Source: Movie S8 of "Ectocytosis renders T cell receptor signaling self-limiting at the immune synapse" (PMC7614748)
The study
The authors use electron microscopy, fluorescence imaging and live imaging of mouse CTLs to follow the T cell receptor during contact with target cells, and ask whether the membrane lipid diacylglycerol (DAG) plays a part in what happens to it.

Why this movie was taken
It goes with tests of a fluorescent DAG probe. CTLs express PKCε fused to GFP (green), a probe that binds DAG. They were loaded with cgSAG, a caged DAG, which was uncaged by 405 nm laser exposure. Live confocal imaging, single green channel; the matching figure uses projections of 25 planes. Imaging began 10 s after uncaging, so no frame shows the cells before it; playback is stated as 25 times real time. The frame interval is not given and no clock is printed. Scale bar 5 µm. Unsure: one figure legend also cites Movie S8 for CTLs with blue-labelled targets, but the frames checked show no blue.

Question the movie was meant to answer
Does the distribution of the DAG probe in the cell change after uncaging, and if so, where and when?

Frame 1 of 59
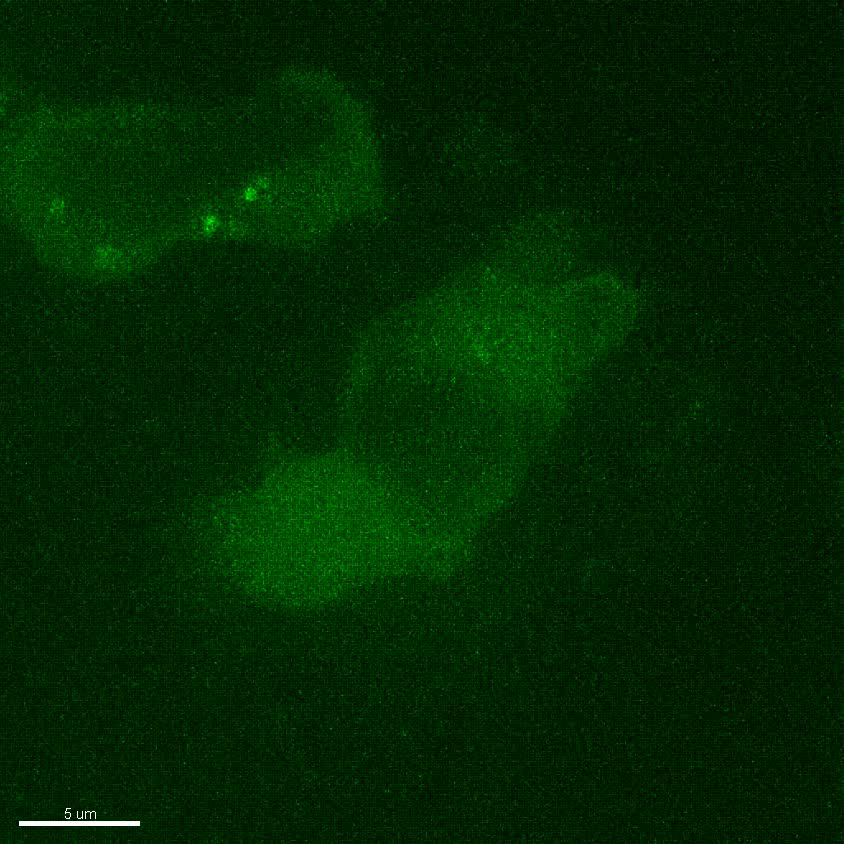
These are mouse cytotoxic T lymphocytes, which kill target cells through a tight contact called the immune synapse. Normally, T cell receptor signalling activates PLCγ1, which splits the membrane lipid PIP2 into soluble IP3 and DAG. DAG stays in the membrane and recruits proteins with C1 domains, until DAG kinases and other enzymes remove it. PKCε is one such protein. It needs no calcium to bind DAG, so PKCε-GFP should leave the cytosol for any accessible membrane where DAG rises. Here, light releases DAG from its caged form, bypassing the receptor; the test is whether the probe moves, and to which membranes.

About 10 s after uncaging, most of the probe still appears cytosolic. In the elongated central cell it fills the cytoplasm at both ends with a diffuse haze around a dimmer oval, probably the nucleus. The brighter end may hold thicker cytoplasm or belong to an overlapping cell. No sharp rim marks the plasma membrane, so there is no clear recruitment there yet. The neighbouring CTL has a few bright puncta, which could be DAG-bearing internal membranes or probe aggregates. With no frame before uncaging, these puncta cannot be called a response, nor can this state be taken as the resting one.

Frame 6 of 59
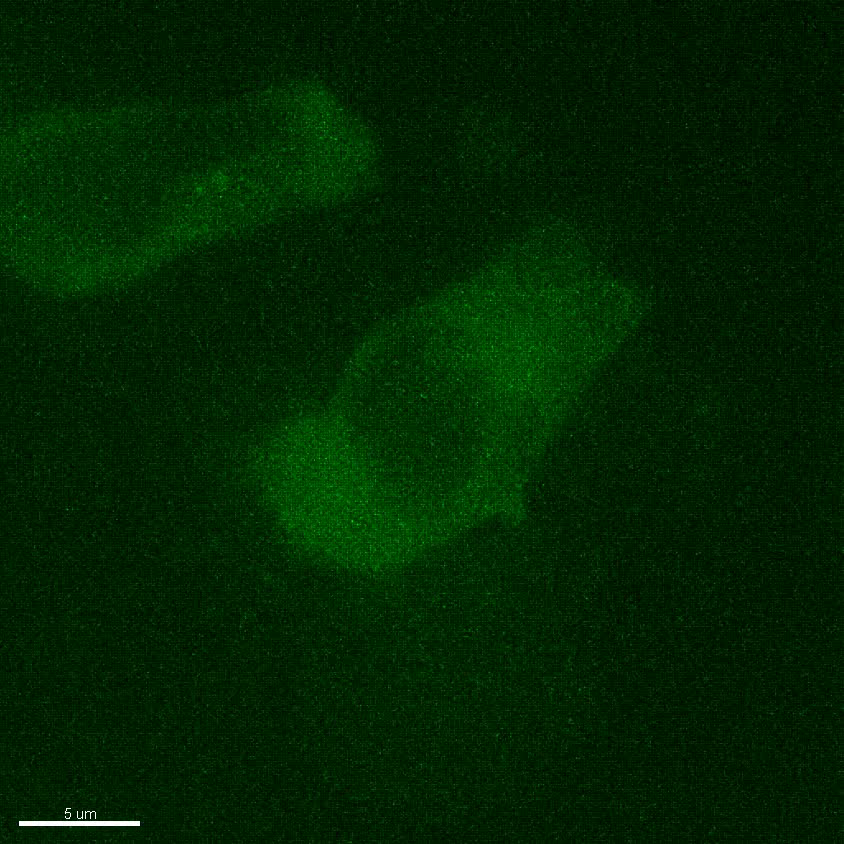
The CTLs are moving, but the probe has not clearly shifted to the plasma membrane. The central cell draws in its brighter end, which goes from a broad spread lobe to a rounded mass against the nucleus, and pushes out a small protrusion on the other flank. Actomyosin contraction and local actin growth probably drive this. CTLs crawl without added DAG, so it cannot be credited to uncaging. The brighter end now runs into the cytoplasm around the nucleus, favouring thicker cytoplasm of the same cell over an overlapping neighbour.

PKCε-GFP still fills the cytoplasm, with no sharp rim, so any DAG at the surface has not yet captured a visible share of it. In the neighbouring CTL the bright puncta fade, almost vanish at frame 5, and then a faint pair is visible again. That return suits vesicles drifting through focus better than a lasting release of probe from DAG-bearing membranes, though bleaching or DAG loss could still contribute to the overall fading.

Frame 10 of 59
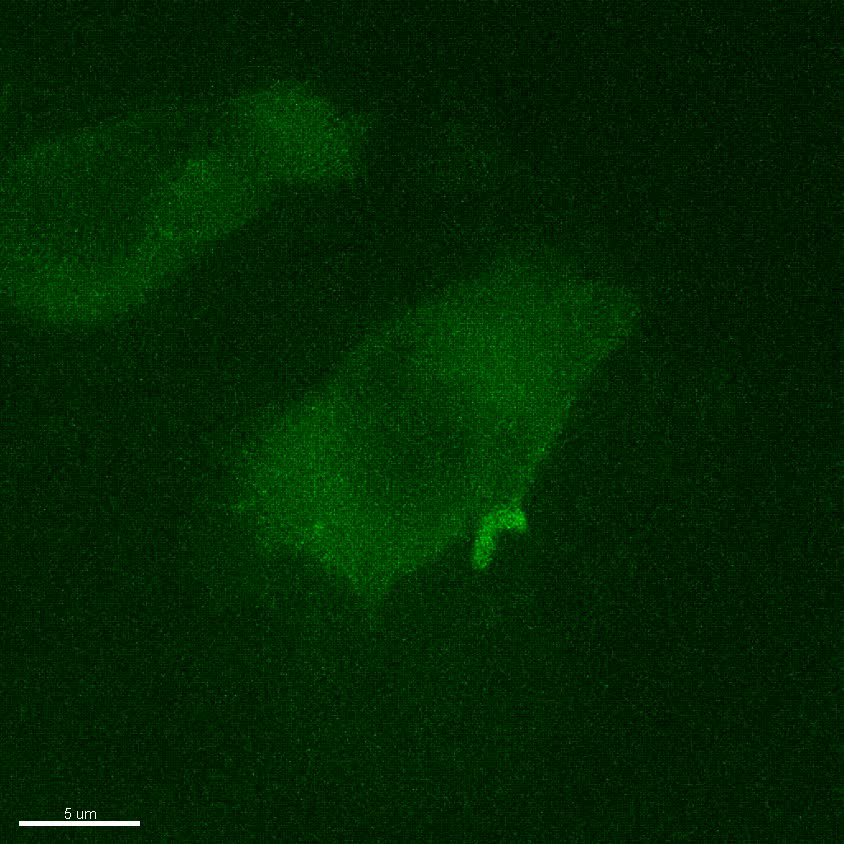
The DAG probe now gathers at one small part of the central CTL's surface, the first clear redistribution in the movie. PKCε-GFP lights up the tip of the flank protrusion at frame 7, and within one more frame the bright area extends into a hook. The hook then lengthens and thickens to about 3 µm, still touching the cell. A thin process filled only with cytosol should look dimmer than the cell body, so this one is probably rich in membrane that binds the probe, consistent with locally high DAG. Folded or stacked membrane could add to the brightness.

I put this protrusion down to crawling; it now looks like the start of a distinct outgrowth. Why this site is unclear: DAG may collect there, or membrane may bulge where its grip on cortical actin weakens. The rest of the surface still shows no comparable rim. The brightest cytoplasm dims by about 5% while the neighbour's holds steady, but the cell is also spreading out, and its total cytoplasmic signal does not fall. Thinning therefore explains this dimming better than bleaching or capture by so small a hook.

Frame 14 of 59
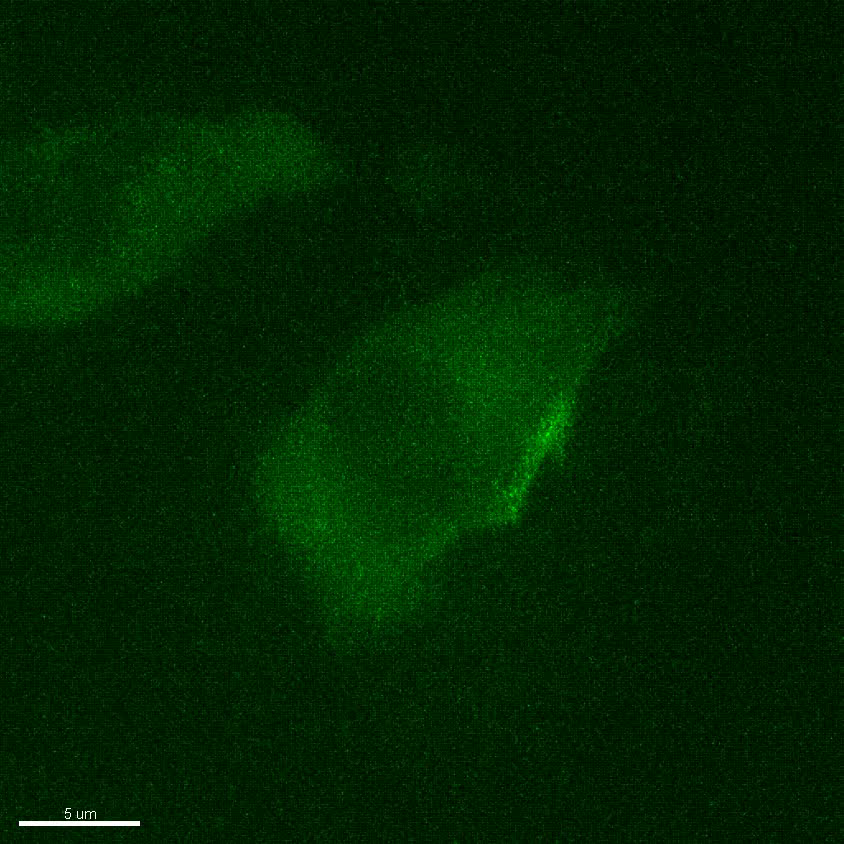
The central CTL now holds the DAG probe along a stretch of its flank instead of in a single projection. The hook collapses within one frame into a ragged, ruffled patch at its base, while a thin line of PKCε-GFP appears further along the same edge. That second site then brightens and briefly puts out a short spike as the first patch shrinks, and the two merge into a band about 5 µm long, brightest at the newer end. My "distinct outgrowth" was therefore a transient fold, part of an actively remodelling edge.

Probe-binding membrane probably flows or ruffles along this flank, with DAG spreading or being made accessible there. DAG-mimicking phorbol esters provoke actin ruffling in many other cells, so DAG could be driving the movement, but folded membrane would also brighten the signal. The opposite flank and the neighbouring CTL still lack a rim, so recruitment remains local. Whether the neighbour received the uncaging light is unknown.

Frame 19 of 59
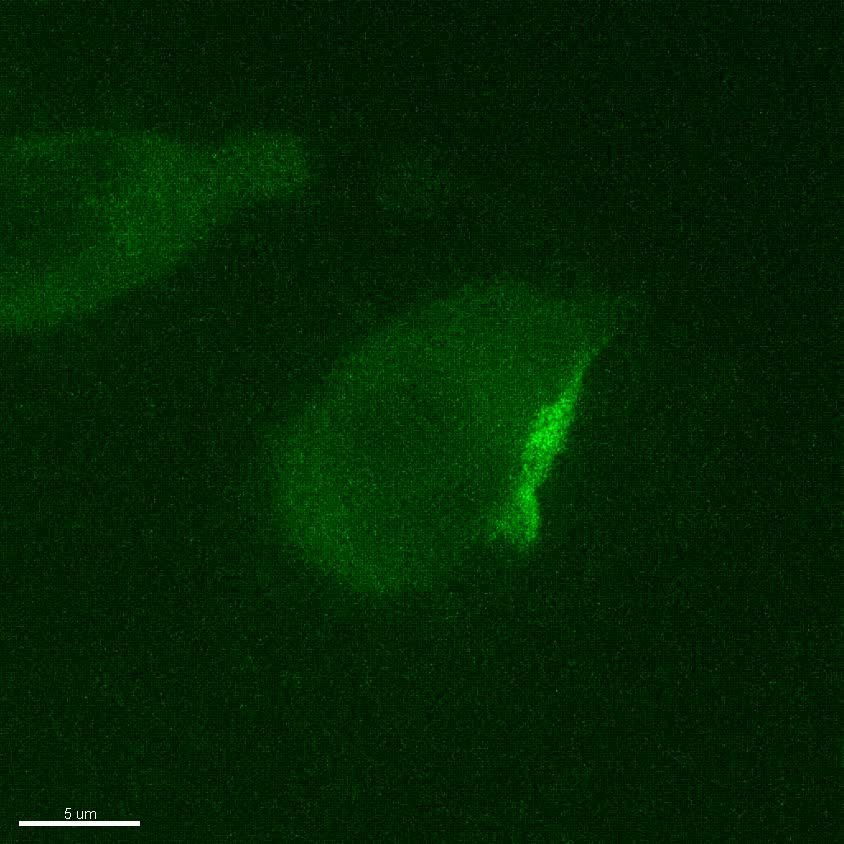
The central CTL now concentrates the DAG probe strongly on one flank. The band of PKCε-GFP brightens and thickens nearly every frame, reaching about 8 µm with a thin extension toward the cell's pointed tip. Its other end flares into a ruffled knob where the first patch had shrunk, so that site has re-formed. Meanwhile the cytoplasm dims, apparently more than the neighbour's, which favours probe capture over bleaching alone.

DAG diffuses readily within a membrane, so a pool left alone should spread around the cell. Confinement to one flank suggests that DAG is trapped or replenished there, or that membrane is piling up in folds. The band's width, over 1 µm, is too thick for a single flat membrane seen edge-on, so ruffles or a tilted sheet probably contribute.

The cell also draws in its lower lobe and rounds up, probably by cortical contraction. That could push membrane and cytoplasm toward the active flank, but the link is a guess.

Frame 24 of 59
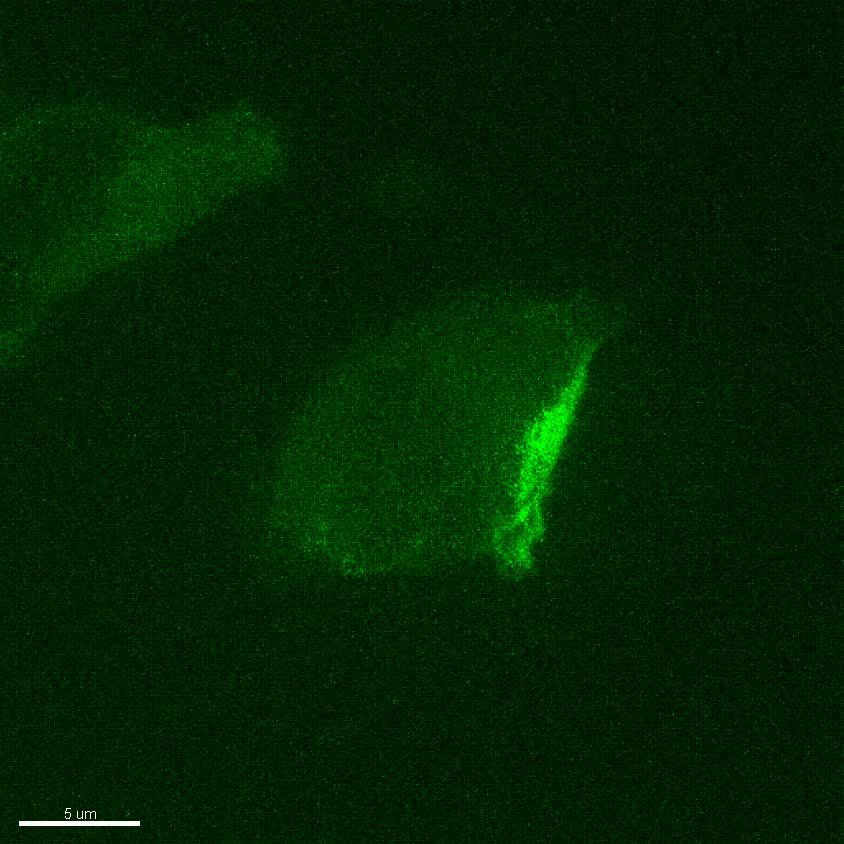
The central CTL keeps moving the DAG probe onto its active flank, and a weaker second site now appears. PKCε-GFP extends the band to about 10 µm, while the cytoplasm fades until the nucleus barely stands out. The neighbour keeps its diffuse cytosolic probe and dark nucleus, so bleaching alone is unlikely to explain the loss.

The band's lower end opens from a solid knob into shifting loops and strands around dimmer centres. These look like the edges of folds, strengthening the idea that piled-up or ruffled membrane supplies part of the brightness. Local DAG could still be high; this single channel lacks a general membrane marker to separate the two.

Near the opposite pole, a small cluster of puncta appears and persists for several frames, then a faint, patchy line follows the lower edge. Probe binding is therefore no longer strictly confined to one flank. DAG may be reaching those membranes, at the surface or just beneath it, though small folds coming into focus could look similar.

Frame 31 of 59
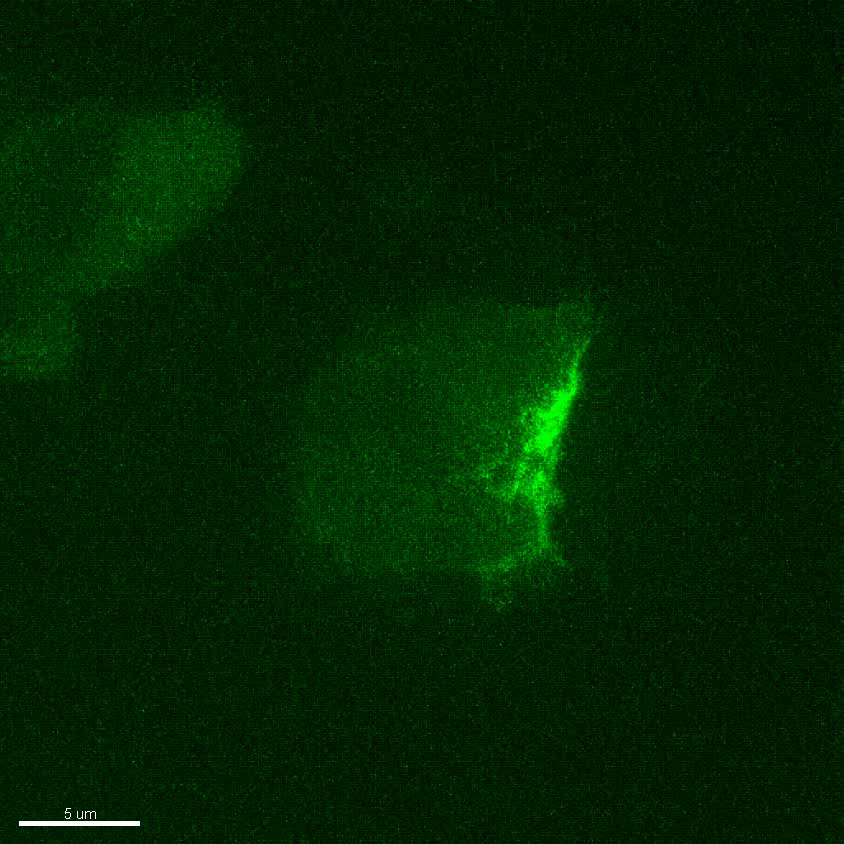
The central CTL completes the build-up of DAG probe on its flank and turns to rearranging the membrane there. Probe above the cytoplasmic level grows about 30% to a first peak near frame 27, then falls by about a sixth. The band's upper core stays bright, while the lower part opens into a loop about 2 µm wide and up to 4 µm long. The loop's inner arm moves down to the cell's edge as the rest thins to a strand. A bright spur pointing into the cell outlasts the loop and splits into several fine strands. Such loops and strands suit ruffles or infoldings, probably shaped by actin. DAG's cone shape favours sharply bent membrane in model bilayers, so it could contribute. The spur looks almost cut off at frame 28 but stays joined by a dimmer bridge, so neither uptake nor shedding is shown.

PKCε-GFP also rounds the lower corner onto the adjoining edge, where a short projection extends and then fades. DAG-bearing membrane may be spreading from the flank. The puncta near the opposite pole vanish within a frame, so that second site was transient. The neighbour changes shape yet keeps its probe diffuse, so movement alone does not produce recruitment.

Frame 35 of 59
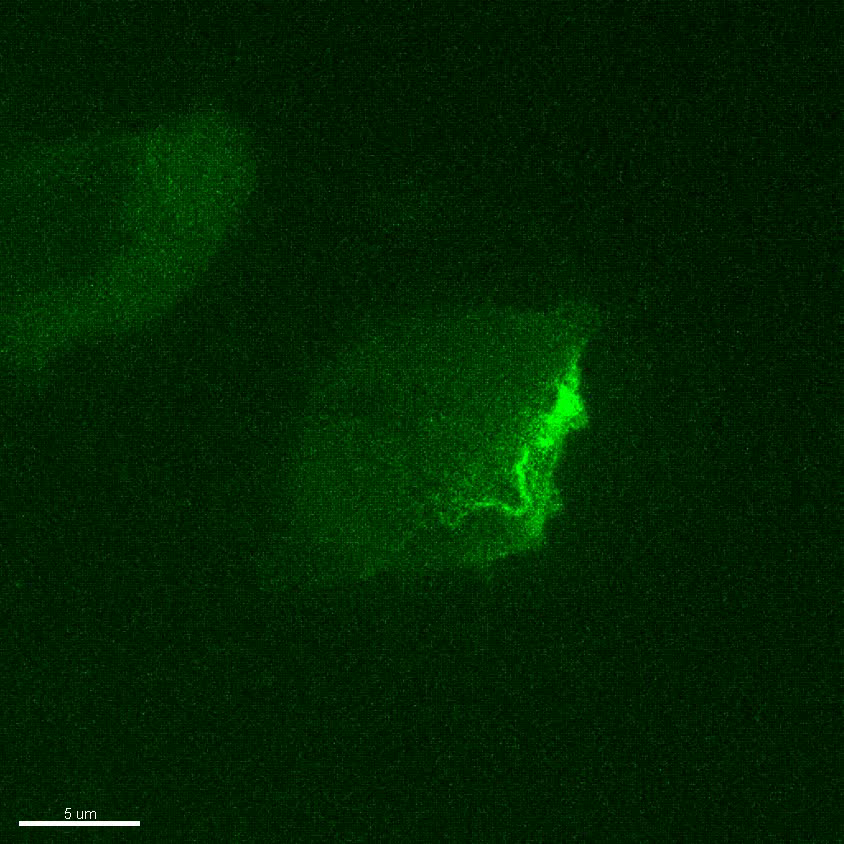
The central CTL draws its DAG-binding membrane into a sharper, longer fold. The strands pointing into the cell first blur, then PKCε-GFP picks out a thin, bent line that lengthens in one frame from about 4.5 to 7 µm, running beside the flank and then turning over the cell body to end in a faint hook. A fainter border persists outside it, so the line is a second membrane profile rather than the retracting edge. It could be a deep infolding or the crest of a ruffle on the upper or lower surface; without depth or a surface dye, I cannot tell. Its continuity with the band argues against a freed vesicle or completed uptake.

The brightest pool condenses toward the upper flank, where a small knob bulges outward. It stays attached, so this is not shedding. The opposite side spreads a faint, thin lobe without a bright rim, and the neighbour also reshapes with diffuse probe. DAG-binding membrane therefore remains polarized while the cell moves.

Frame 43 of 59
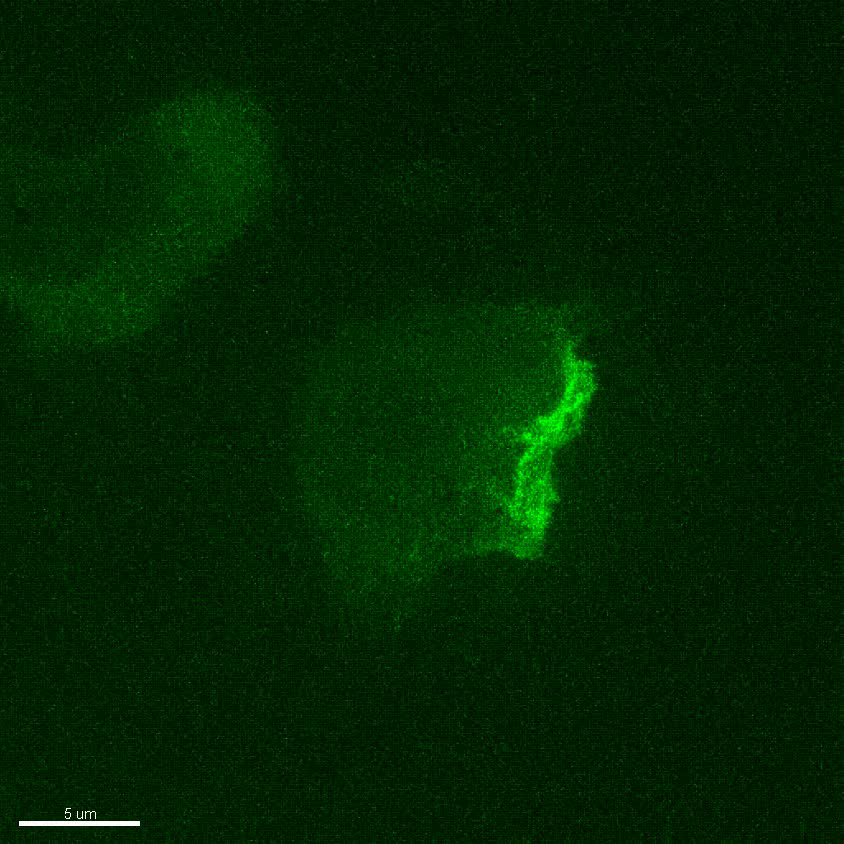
The central CTL folds its DAG-binding membrane back into a compact band, so the long inward line was a transient fold rather than a shown step toward uptake. PKCε-GFP first follows the line a little further over the cell body. The line then breaks up and fades over a few frames, leaving short spurs at the band's inner edge and some faint specks around frames 40 and 41 that do not persist as a traceable vesicle. It probably flattened back, though part may have left the focal plane.

Meanwhile the upper knob spreads into a broad, pointed lobe with fairly even probe, then narrows again. The flank's probe rises about 15% to a second peak near frame 41 as this lobe broadens. That looks like a ruffle seen partly face-on, supporting a tilted sheet as one source of the band's width. The lower band fills in, so the probe now lies more evenly along about 9 µm.

The adjoining lower edge curves inward beside a faint, spreading lobe, but neither gains a lasting bright rim. This weakens my suggestion that DAG-bearing membrane was spreading around that corner. The neighbour bends and moves with its probe still diffuse. Retention on one flank therefore outlasts individual folds, by a mechanism this movie cannot identify.

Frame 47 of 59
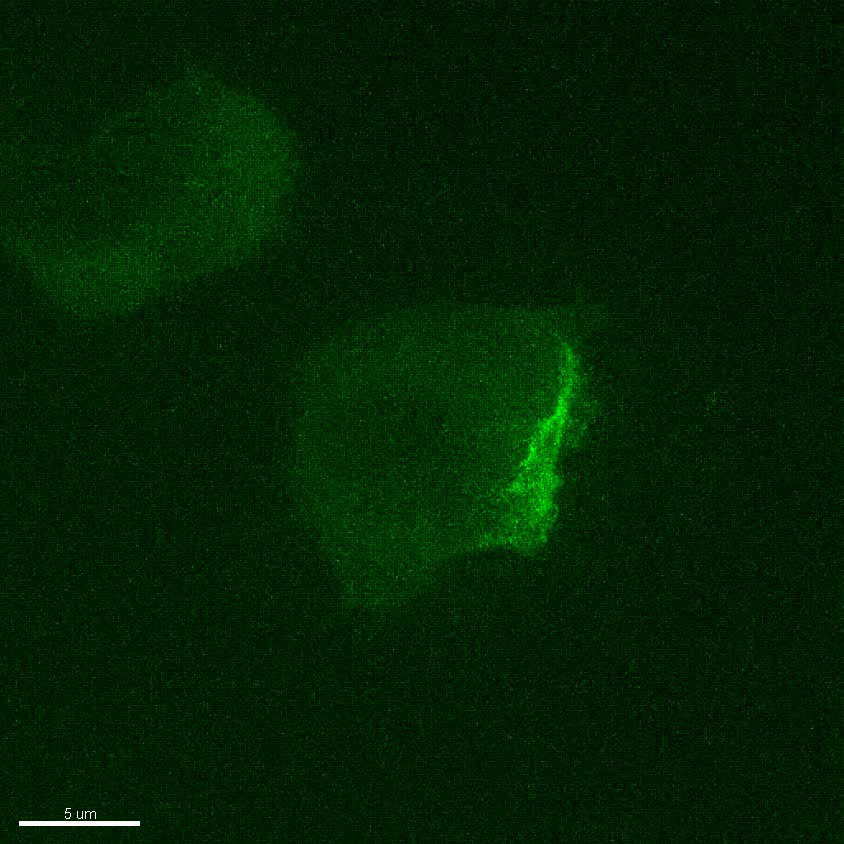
The central CTL flattens its upper flank and holds less DAG probe on the whole active side, the first sign that recruitment may be easing. The upper lobe flattens over two frames, leaving PKCε-GFP in a thin, smooth line, as expected if a ruffle unfolds into membrane seen edge-on. The lower half stays a broad sheet: its inner edge sharpens into a line, then breaks into spurs, so folding continues there.

The band's signal above the cytoplasm falls by about a third, more in the flattening upper part than in the lower. The cytoplasm holds level while the neighbour's dims slightly, and the nucleus shows again as a dark oval. DAG kinases may be consuming DAG and releasing probe, but unfolding or a focus change could do the same; the cell's outline also becomes clearer.

By the end, a faint lobe lies outside the upper line, so new protrusion need not be probe-rich. A tapering line along the adjoining lower edge is clearest for about three frames before shortening, so I dismissed spread around that corner too firmly. The neighbour broadens, its probe still diffuse.

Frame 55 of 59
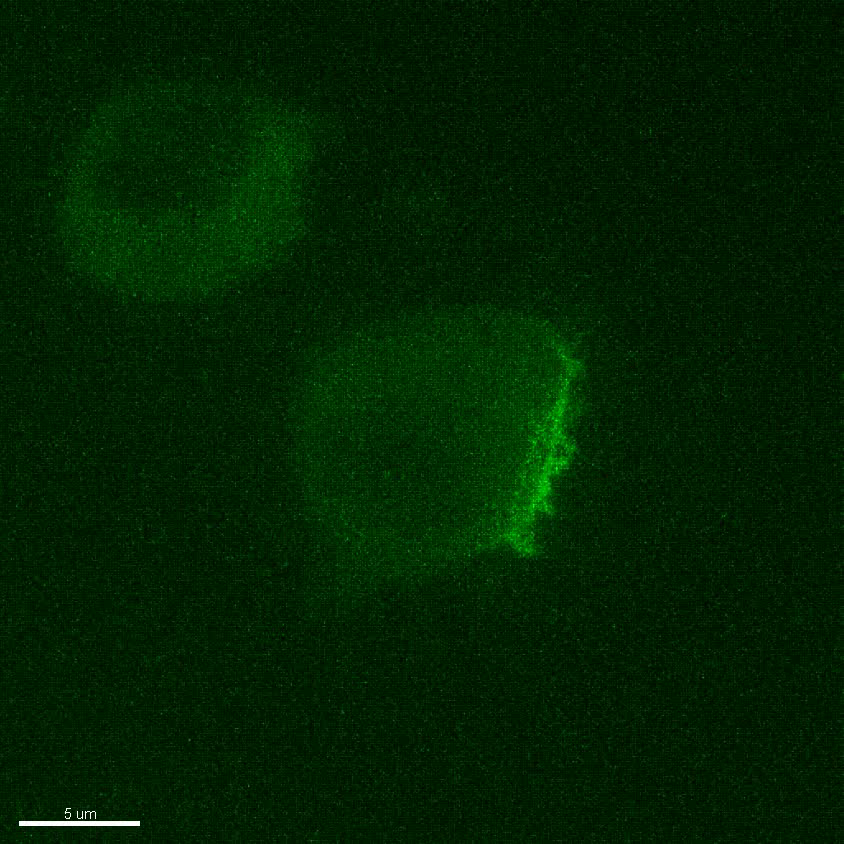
The central CTL splits its DAG-binding membrane into two sheets or folds and then draws them together again, keeping the probe on the same flank throughout. PKCε-GFP first marks an inner line parallel to the edge, joined to the outer one by short bridges and ending in a small hook. The hook breaks into spurs, then both lines close up into a straighter, narrower band, still a little over 8 µm long. As with the earlier inward line, no labelled vesicle visibly separates.

The band regains only about a tenth of its signal while doubled, then falls to about three quarters of its level at frame 47 as it narrows. The easing of recruitment therefore continues after a short pause. Brightness partly follows how much membrane is folded in view, so unfolding and DAG turnover could both contribute.

Short projections now roughen the outer edge, probably actin-driven ruffles, and a weak line curls around the upper corner. Elsewhere the cell rounds up, its lower lobe shrinking without a bright rim. The neighbour also rounds up as its trailing part retracts, its probe diffuse around a clear nucleus, so rounding alone does not recruit the probe.

